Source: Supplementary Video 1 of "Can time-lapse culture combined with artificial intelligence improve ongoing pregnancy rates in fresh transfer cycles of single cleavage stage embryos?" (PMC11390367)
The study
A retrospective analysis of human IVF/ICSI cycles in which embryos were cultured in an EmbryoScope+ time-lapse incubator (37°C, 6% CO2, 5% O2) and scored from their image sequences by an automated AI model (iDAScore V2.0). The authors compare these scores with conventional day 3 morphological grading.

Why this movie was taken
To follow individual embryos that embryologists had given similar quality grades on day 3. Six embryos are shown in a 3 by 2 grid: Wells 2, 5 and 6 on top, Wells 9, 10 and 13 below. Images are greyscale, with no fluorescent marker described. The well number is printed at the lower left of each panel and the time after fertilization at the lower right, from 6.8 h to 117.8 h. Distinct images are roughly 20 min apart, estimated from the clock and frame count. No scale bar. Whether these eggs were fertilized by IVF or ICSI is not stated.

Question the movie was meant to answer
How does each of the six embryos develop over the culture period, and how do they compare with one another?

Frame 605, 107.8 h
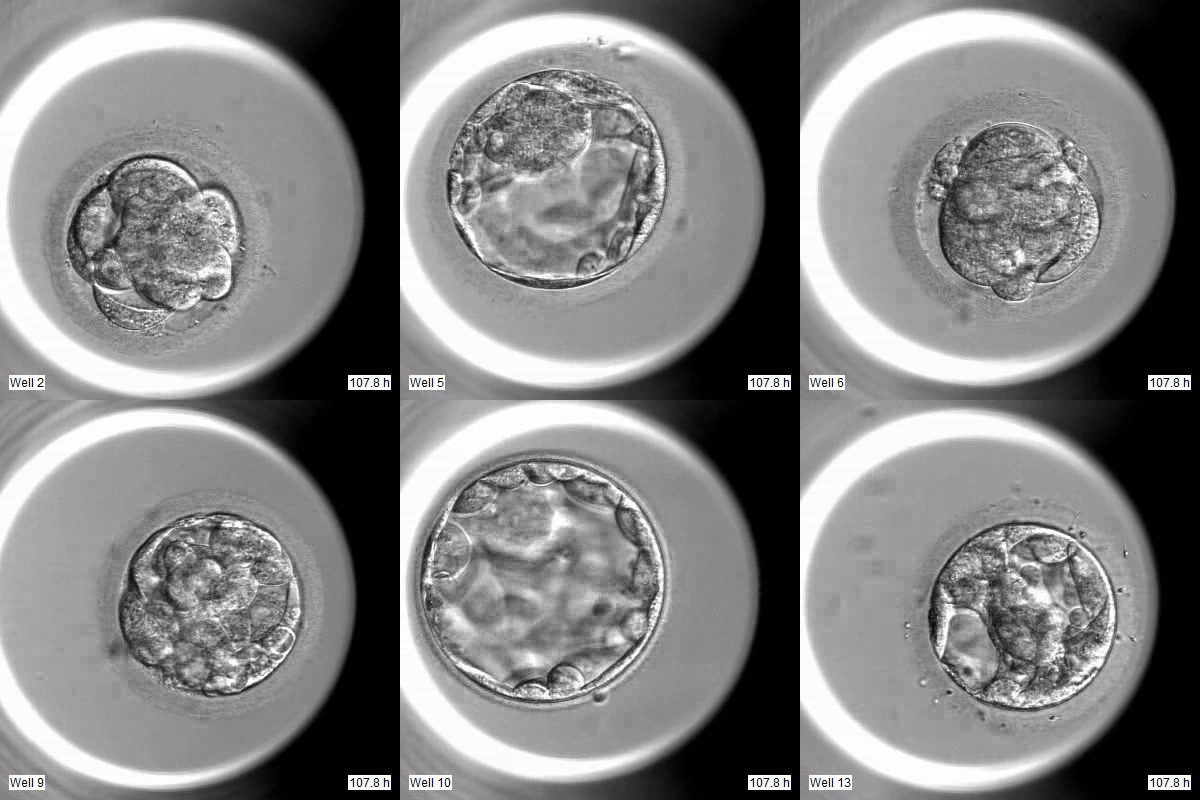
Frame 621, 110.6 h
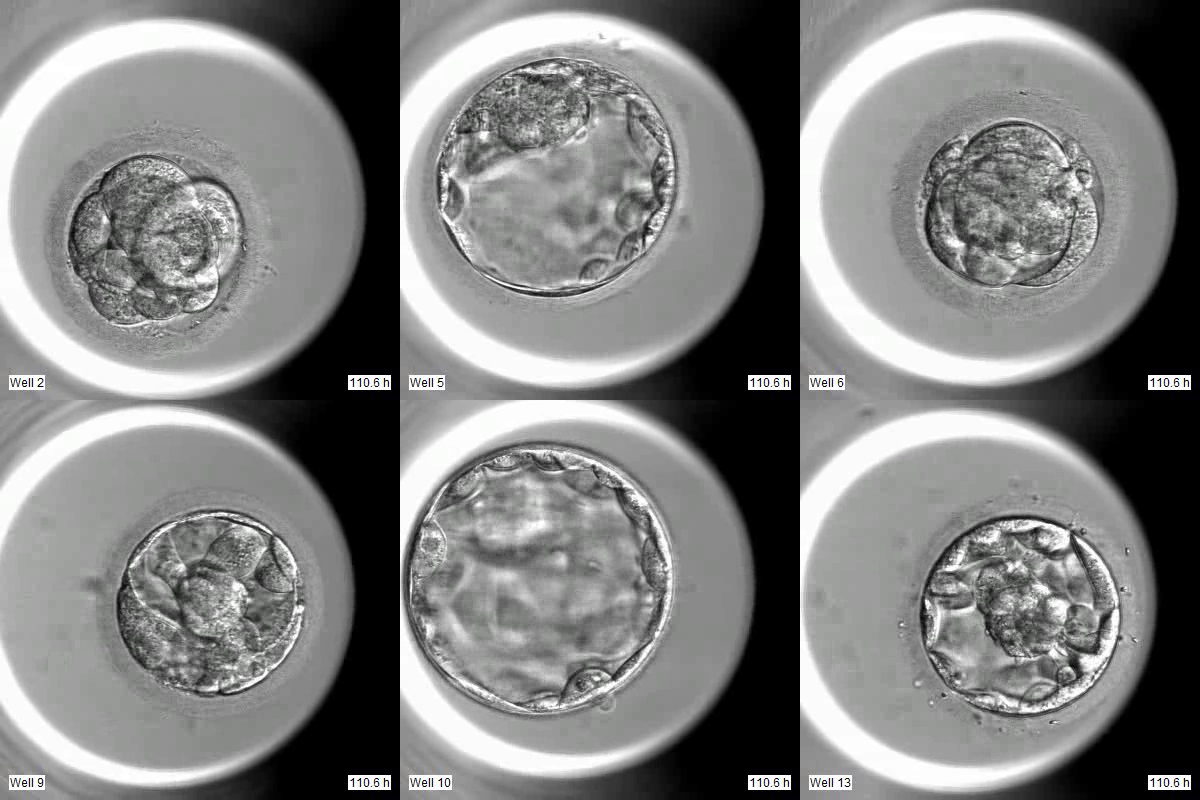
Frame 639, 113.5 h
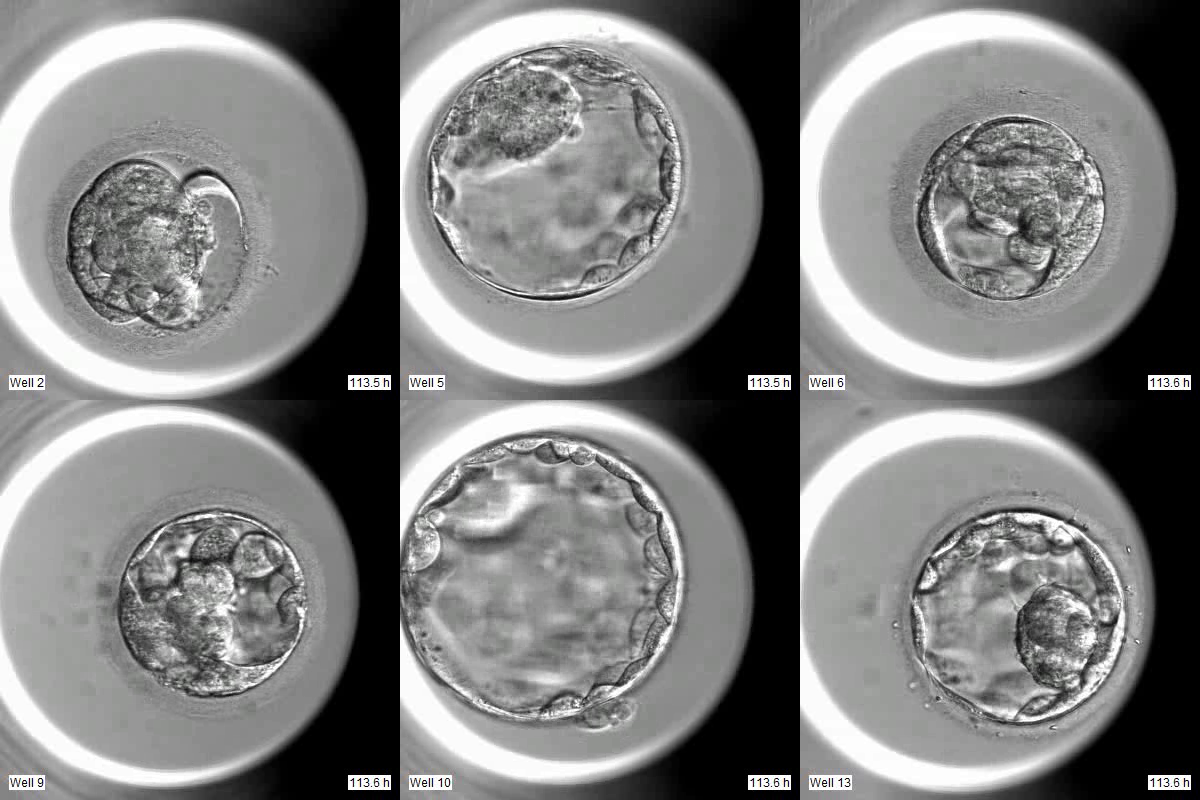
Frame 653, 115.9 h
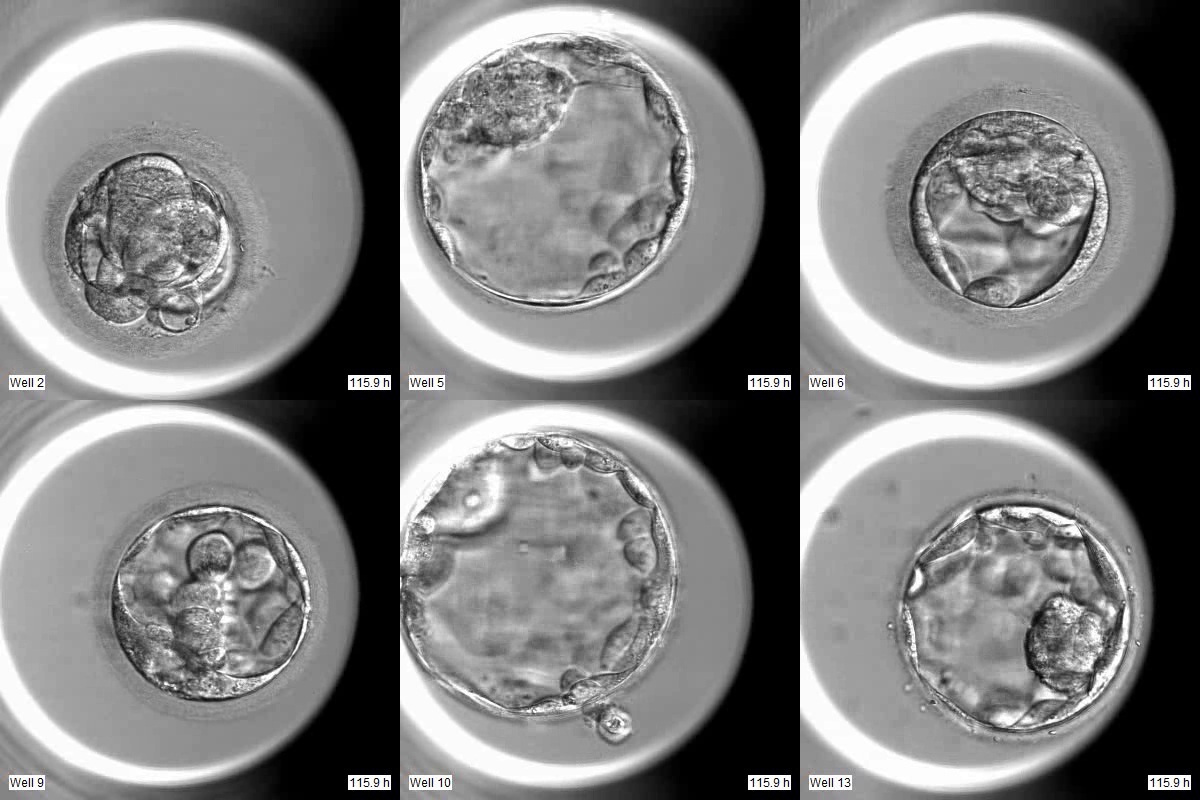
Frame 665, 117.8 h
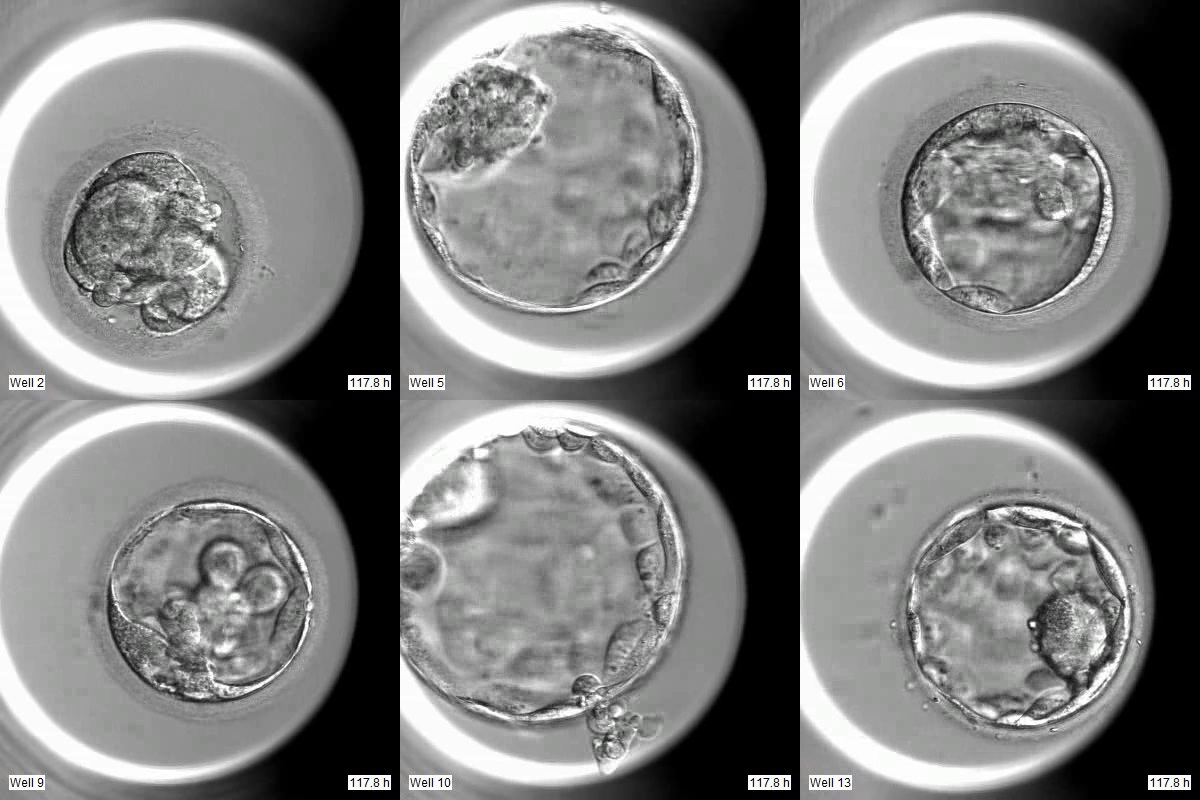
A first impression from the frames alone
A clear crescent-shaped bleb or cell seems to travel around the embryo margin and swell, in place of a lasting cavity. Seen: a smooth marginal crescent is present at about 105-111 h. It becomes a thin arc beside a broad pale space at 113.5 h, then a clear oval further along the margin at 114.6 h, and granular lobes fill that side by 115.9 h. Inference: it could be a propagating bleb, as in the circumferential 'circus movements' known from dissociated fish and amphibian blastomeres. It could also be one outer cell sealing a small leaky lumen, or a swelling dying cell. Travel of a bleb around a failing human morula would be unusual, and it would make a late pale space easy to misread as cavitation.

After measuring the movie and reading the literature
Clear edge space shifts, then shrinks, in failed embryo
In one human embryo that never became a blastocyst, a granular lobe slid partway along the edge and a clear space opened behind it, shifted the same way and shrank within about three hours; ordinary loosening and shifting of outer cells explains this at least as well as a circling bleb, and the images cannot prove either.

This is one event in one of six embryos, and its cause is untested: the file has a single focal plane, no stain and an image about every 20 minutes.

Well 2, labelled CP at 116.1 h, formed no usable blastocyst. Late in culture its right margin reshapes. This is not drift or rotation of the whole embryo: the well moves at most 2.4 pixels, and the left side keeps its position.

The order of events differs from the first description. The crescent at 105-111 h is granular. From 111.4 h a granular lobe slides clockwise, its leading edge passing from 23 to 97 degrees in 2.4 h. A clear sac appears behind it. Smooth pale area then peaks at 113.8 h, in all five detector settings tried. Only afterwards does the rear edge jump from -62 to -24 to -9 degrees in 0.8 h, ending as an oval that cannot be found in the next image. So at least two bodies move in turn.

Several measurements weaken the striking version. The growth ranges from 2.8- to 36-fold depending on the setting, and loose settings leave a pale gap after the supposed collapse. The closed sac at 112.9 h is darker than the pale space that follows, and that later space has the brightness of ordinary open gaps beside the same embryo. The two may therefore be different compartments.

The reading I favour, at about 37%, is ordinary: outer cells loosen, a sac or cell retracts, open space beside the zona is exposed, and a neighbour slides in. A leaky lumen that collapsed is next (25%); the concave crescent at 114.2 h and thin stretched arcs afterwards support it. A single cell ballooned by fluid (20%) or different cells coming into focus (12%) also remain. A circling bleb is least likely (6%): there is no full turn, and sampling is too sparse to follow one; mouse cortical waves, for comparison, repeat every 80-150 s.

The siblings offer partial comparison. The same detector finds the later cavities of Wells 5, 10 and 13, while Well 2's pale space alone was followed by none. Well 9 had a vesicle-filled clear area that shrank quickly. None showed a sliding crescent in the spans viewed.

The paper does not mention the event in the text read or in its two figures. The nearest study opened reports decompaction and recompaction in 168 of 281 human morulae. What is left as new is a small description. The practical caution is that a late pale space in a failing embryo should not be called a cavity from one still.

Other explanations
1. Abortive cavitation, a leaky lumen sealed by outer cells that collapses (about 25%). For: concave crescent at 643; thin stretched arcs at 651-663; small gaps between left cells at 595-609; Well 10's cavity shrinks at 545. Against: brightness equals open gaps; closed 635 sac is darker; smooth loss is not clean at loose settings.
2. One cell ballooned by a vacuole or a clear static bleb, possibly dying (about 20%). For: closed, darker sac at 635 with small vesicles beside it; cap-like crescent. Against: no nucleus or membrane marker; the lower border is lost at 637.
3. Different cells entering focus in turn (about 12%). For: the crescent and oval share few features; the oval is lost in one step; the granular lobe is a different body from the clear one. Against: intermediate image at 643 (rear edge -62, -24, -9 deg).
4. Circling bleb or circus movement (about 6%). For: both bodies move clockwise. Against: no full turn; changing form; 20-min sampling would alias a fast bleb, and mouse cortical waves have 80-150 s periods.
5. Whole-embryo rotation or drift: rejected.

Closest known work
Nearest: PMC9883889 (opened by passages). Human time-lapse; cells excluded or extruded at compaction; 168 of 281 morulae (59.8%) decompacted and recompacted. Same: outer cells leave and rejoin the mass. Left as new: only a description of a clear space shifting along part of one margin.
PMC10546075 (opened by passages): spontaneous collapse pooled at 37.0% of human blastocysts. Same: abrupt loss of a fluid space. Differs: true blastocysts.
PMC9627164 (opened by passages): vacuoles on days 3-4 impair blastocyst formation; no travelling sac in passages read.
PMC5575028 (opened by passages): arrested embryos and excluded cells with genome loss; no matching dynamics read.
PMC8982894 (opened by passages): mouse cortical waves, period 80-150 s, far faster.
PMC3989058 (keyword search only): bleb review, only a Fundulus reference title matched; classical circus movement not verified from a source.
PMC6993169, PMC11247853 (openings only): blastocyst collapse.

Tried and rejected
Repeated frames, drift and whole-embryo rotation were rejected as causes. Right-sector cross-correlation failed where shape changed. Regular repeating waves not established. Five detector settings: peak robust, fold-growth and disappearance not. The sibling counts in a check used badly centred circles and are discarded; a check repeats them correctly. My first brightness boxes included edges; smooth-pixel values weakened the sealed-lumen reading, so I lowered it from first place. Ten title-and-abstract searches found no circling bleb in a human morula, which is weak evidence of absence.

